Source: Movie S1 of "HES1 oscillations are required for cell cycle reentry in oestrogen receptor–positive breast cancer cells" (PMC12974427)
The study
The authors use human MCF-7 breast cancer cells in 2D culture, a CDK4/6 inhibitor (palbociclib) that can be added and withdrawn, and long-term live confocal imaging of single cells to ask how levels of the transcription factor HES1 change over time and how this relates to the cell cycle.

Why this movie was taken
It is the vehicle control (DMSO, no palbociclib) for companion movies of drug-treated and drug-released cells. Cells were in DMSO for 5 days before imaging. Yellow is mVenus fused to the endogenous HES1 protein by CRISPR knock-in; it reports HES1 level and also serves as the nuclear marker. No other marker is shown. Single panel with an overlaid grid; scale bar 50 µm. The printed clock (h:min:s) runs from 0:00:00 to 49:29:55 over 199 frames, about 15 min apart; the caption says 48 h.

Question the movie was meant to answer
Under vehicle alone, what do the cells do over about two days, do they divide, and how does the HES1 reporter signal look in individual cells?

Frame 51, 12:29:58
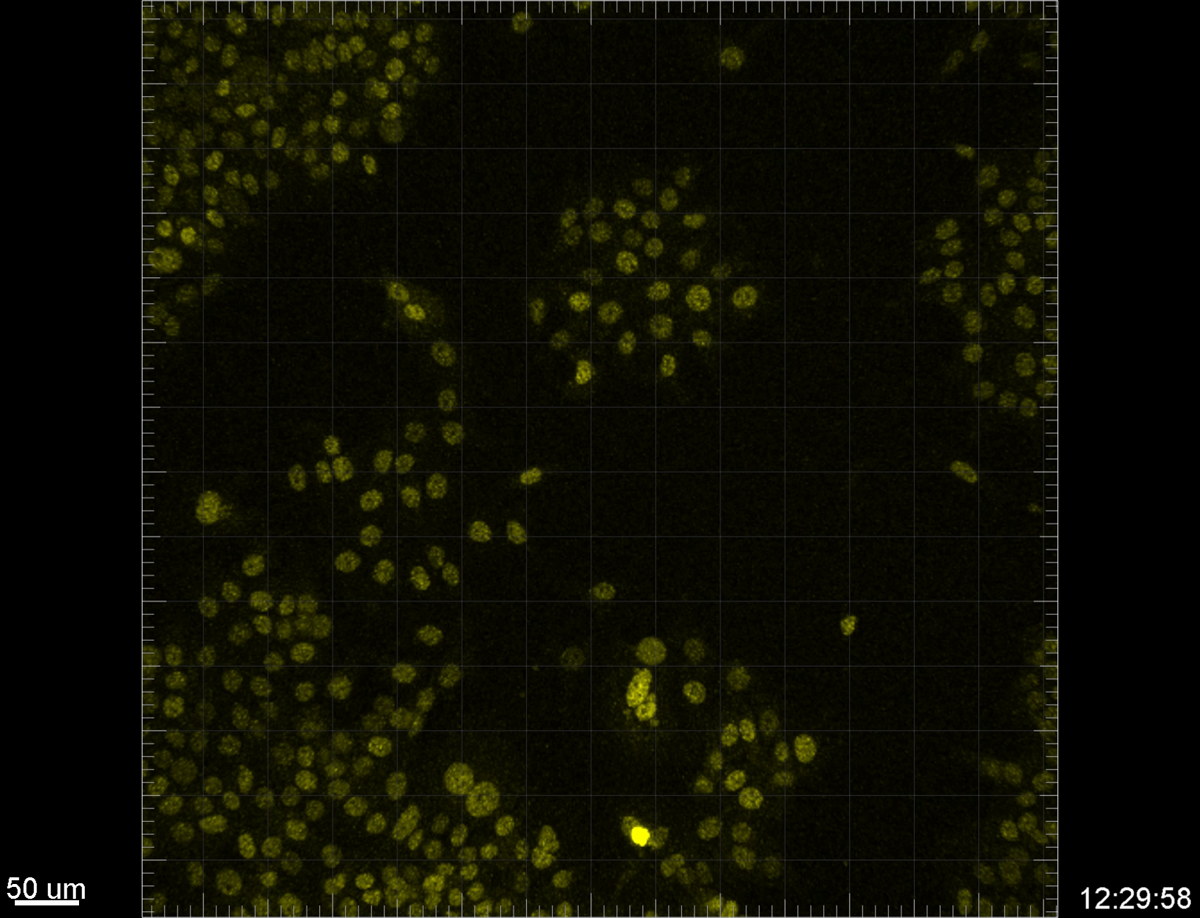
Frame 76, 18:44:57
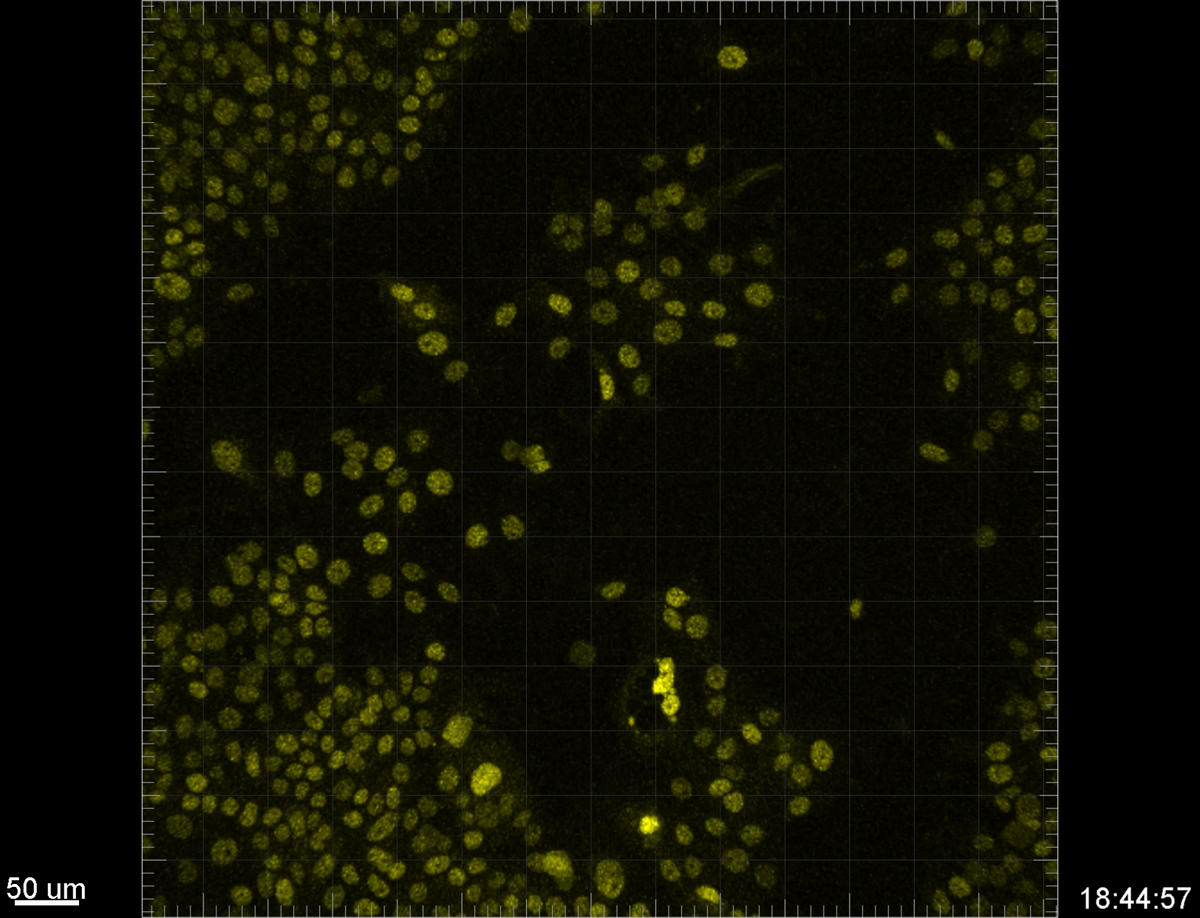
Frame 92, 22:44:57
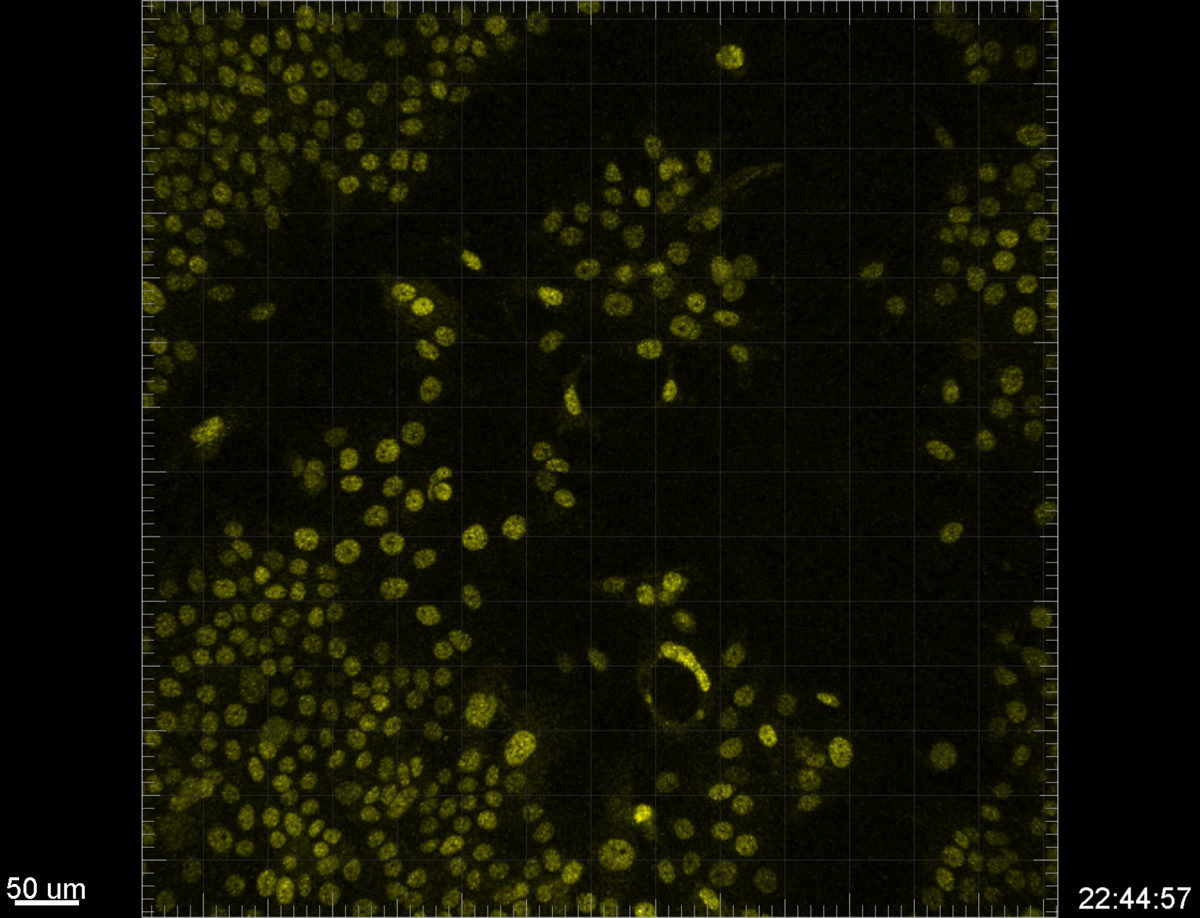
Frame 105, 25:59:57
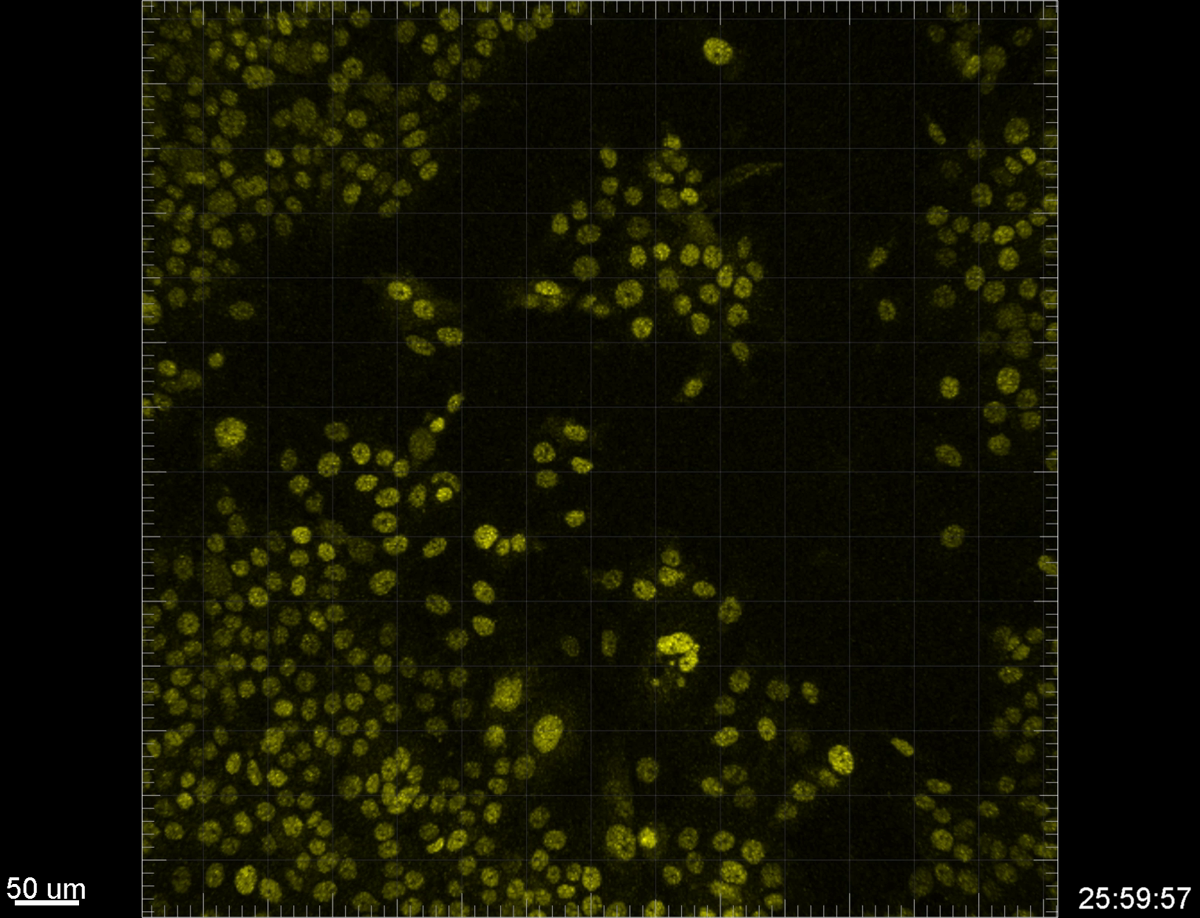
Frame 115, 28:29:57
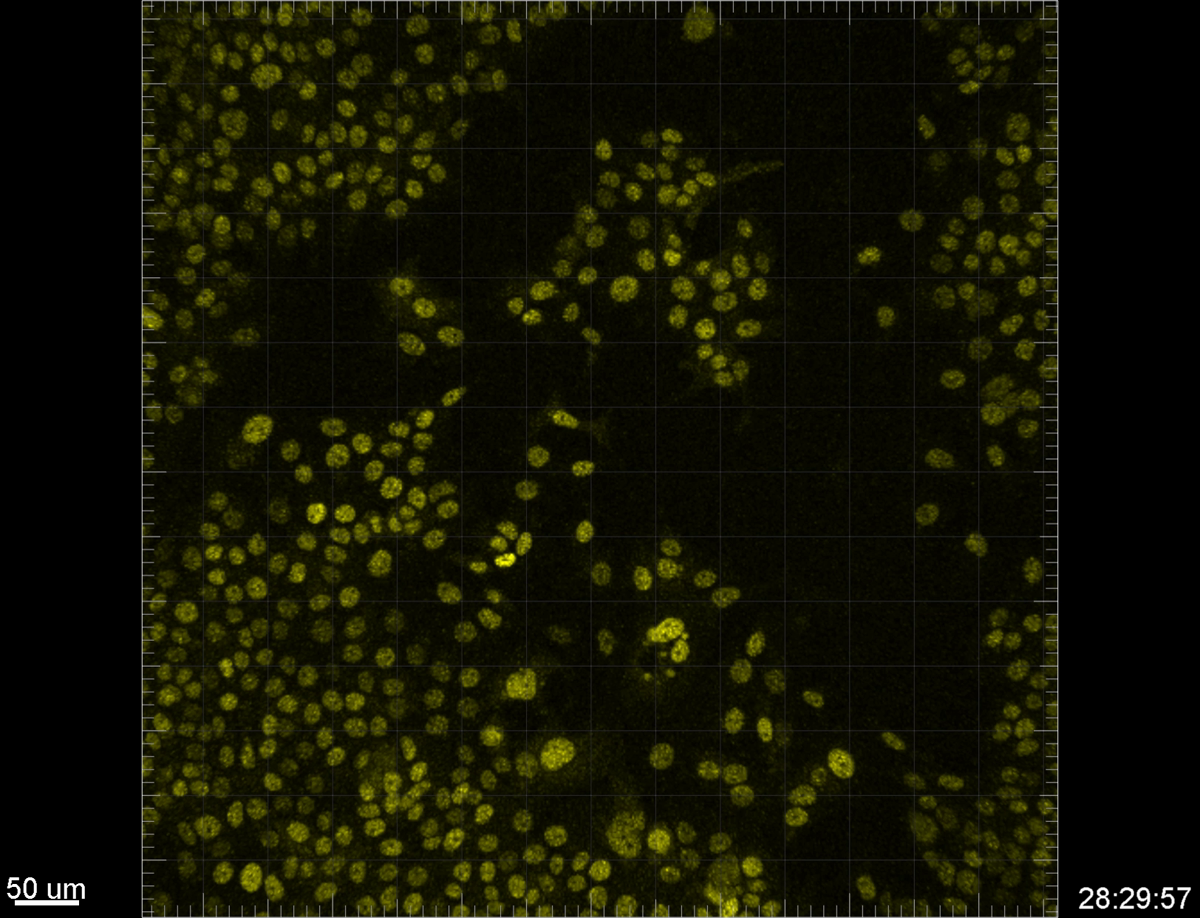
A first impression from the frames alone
One sister pair appears trackable birth to division: about 19 and 21 h cycles, with HES1 faint after birth and brighter before mitosis. Seen: the ball at 6:15 splits at 6:30. Its daughters appear to stay paired through about 14, 15:30, 19:45 and 22:45 h, and the pair there divides at about 25:30 and 28:00. The notes did not link these events. If the tracking is right, the sisters cycled in about 19 and 21 h and differed by about 2.5 h. HES1 is faint at birth, modest at midday one and visibly stronger from about 20 h, and the later-dividing sister is the brighter. The approximate tripling of nuclei in 49 h implies a mean doubling near 30 h (inference, ignoring migration), so this lineage looks fast. It bears on the study question: whether each cycle contains a HES1 dip and late rise, and whether the level sets the sister delay. Field-wide dimming and recovery overlap this rise.

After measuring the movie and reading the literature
Sister cells: same HES1 rhythm, unequal cycle lengths
Two sister breast cancer cells can be followed from birth to division (18.5 and 21.25 h); both show an early HES1 peak, a mid-cycle dip and a late rise, the rhythm the source paper already reports, and in three sister pairs the late level did not reliably say which sister divides first.

First, what could not be tested. This movie has no constitutive nuclear marker and no S-phase marker, so the dip cannot be tied to G1/S here. Sister pairs were not tracked in the other movies. A control comparing signal range in unaligned tracks did not separate cycling from arrested cells (1.67 against 1.64; 18% at or above twofold in both). Range alone is therefore not evidence for a cycle-linked rhythm.

The first reader linked scattered events into one lineage and got it right. The solitary mother beside the middle-left island divides at frame 27 (6:30). Her daughters stay side by side in open ground and were followed almost frame by frame until both divided. The right daughter rounds at 24:15 and is two cells at 25:00; the left rounds at 26:45 and is two by about 27:45. The cycles last 18.5 and 21.25 h, a gap of about 2.5-2.75 h. Small steps rule out a replaced cell.

The HES1 description is half right. The signal is low in mitosis and briefly afterwards. Within two hours the right sister reaches 96 units, above its own premitotic level, and the left 65. Both fall to about 45 near 7.5 h after birth, then rise to about 112 (left) and 80 (right). The field median stays about 40-43 through the rise, though it includes dividing cells. The minimum lies 13.75 and 10.75 h before the split.

That is the paper's own result. Its text says HES1 starts high, dips, and rises before mitosis, with the dip 10-14 h before division; Figures 2C-E and 3A-D plot it. The supplement gives 57 h for two generations, so this pair is fast. Of four cells in two further pairs, two show a clear dip and two vary little.

Does the level set the sister delay? The later sister was brighter late in this pair only: 1 of 3. In one further pair, with cycles of about 21.75 and 29.25 h, late levels are equal (56 and 55); in the other, about 20 and 21.5 h, they are equal too, and its gap is near reading error. Early on, the brighter sister divides first in 2 of 3 pairs, and the third is even. Three pairs cannot decide this, and no cause was tested.

Sisters with similar but unequal cycles are expected from lineage studies. What remains new is only a sister contrast in three pairs without a rule. Figures 1, 5, 6 and the supplementary figure pages were not viewed.

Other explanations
1) Tracking swap: rejected; near frame-by-frame views, small steps, separated isolated nuclei; below 0.02. 
2) Bleaching, focus or display recovery makes the rise: field median nearly flat while L more than doubles, sisters about 37 px apart rise at different times, and the Methods use maximum projections of ~40 um stacks; about 0.03. Nuclear shape is not fully excluded: area and integrated signal rise together late, against pure compaction, but R's smaller early nucleus (261-287 vs 316-330 px) may add to its early peak, although its integrated signal is also higher (26k vs 19k, frames 36-42). 
3) Non-cycle HES1 fluctuation that happens to fit: similar ranges occur in arrested S2; about 0.05. 
4) Higher late HES1 delays division: 1 of 3 pairs; about 0.03. 
5) Higher early-G1 HES1 goes with the earlier-dividing sister: 2 of 3 pairs (96 vs 65 peak; 56 vs 38 at 2-3.5 h), no contrast in the third (35 vs 36); too few for a test; about 0.08. This can coexist with the best explanation.

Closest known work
PMC12974427 (opened, source): same cells and reporter, same peak-dip-rise, n = 90 cells; differs only in following mother-daughter traces rather than contrasting sisters. PMC7018508 (opened at the sister passages): lineage trees of human cancer cells and mouse ES cells; reports that sister cycle lengths are similar across many cell types, with cell-intrinsic variation; no HES1. PMC5050025 (abstract only): modelled Hes1/miR-9 noise spreading differentiation timing; not cycle length. Sabherwal et al. 2021 (source reference 39) first reported the dip 10-14 h before mitosis, as cited by the source; the search did not return it and it was not read. What is left as new: only the contrast of HES1 traces between sisters, in 3 pairs, with no established rule.

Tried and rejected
First segmentation failed in 32 of 199 frames; field median was interpolated there. A second segmentation gave counts in all 160 frames used. Automated mitosis detection recovered 2 of 5 known rounding events, so it only nominated candidates. Of 7 candidate pairs, 6 were shown as strips and 2 kept; the others had a missed division or a neighbour taken for a sister. Pair 60/606 was timed from strips at 4-5 frame spacing, so its 1.5 h gap has about 1 h error per cell. Range control (max/min over 18.5 h): 1.67 in S1 (n=259 tracks), 1.64 in S2 (n=115); both 18% at or above 2.0, so it failed to separate cycling from arrested cells. Sister traces correlated only weakly (r = 0.28). Pair C/D merged in tracking and was dropped. S3 not tracked.

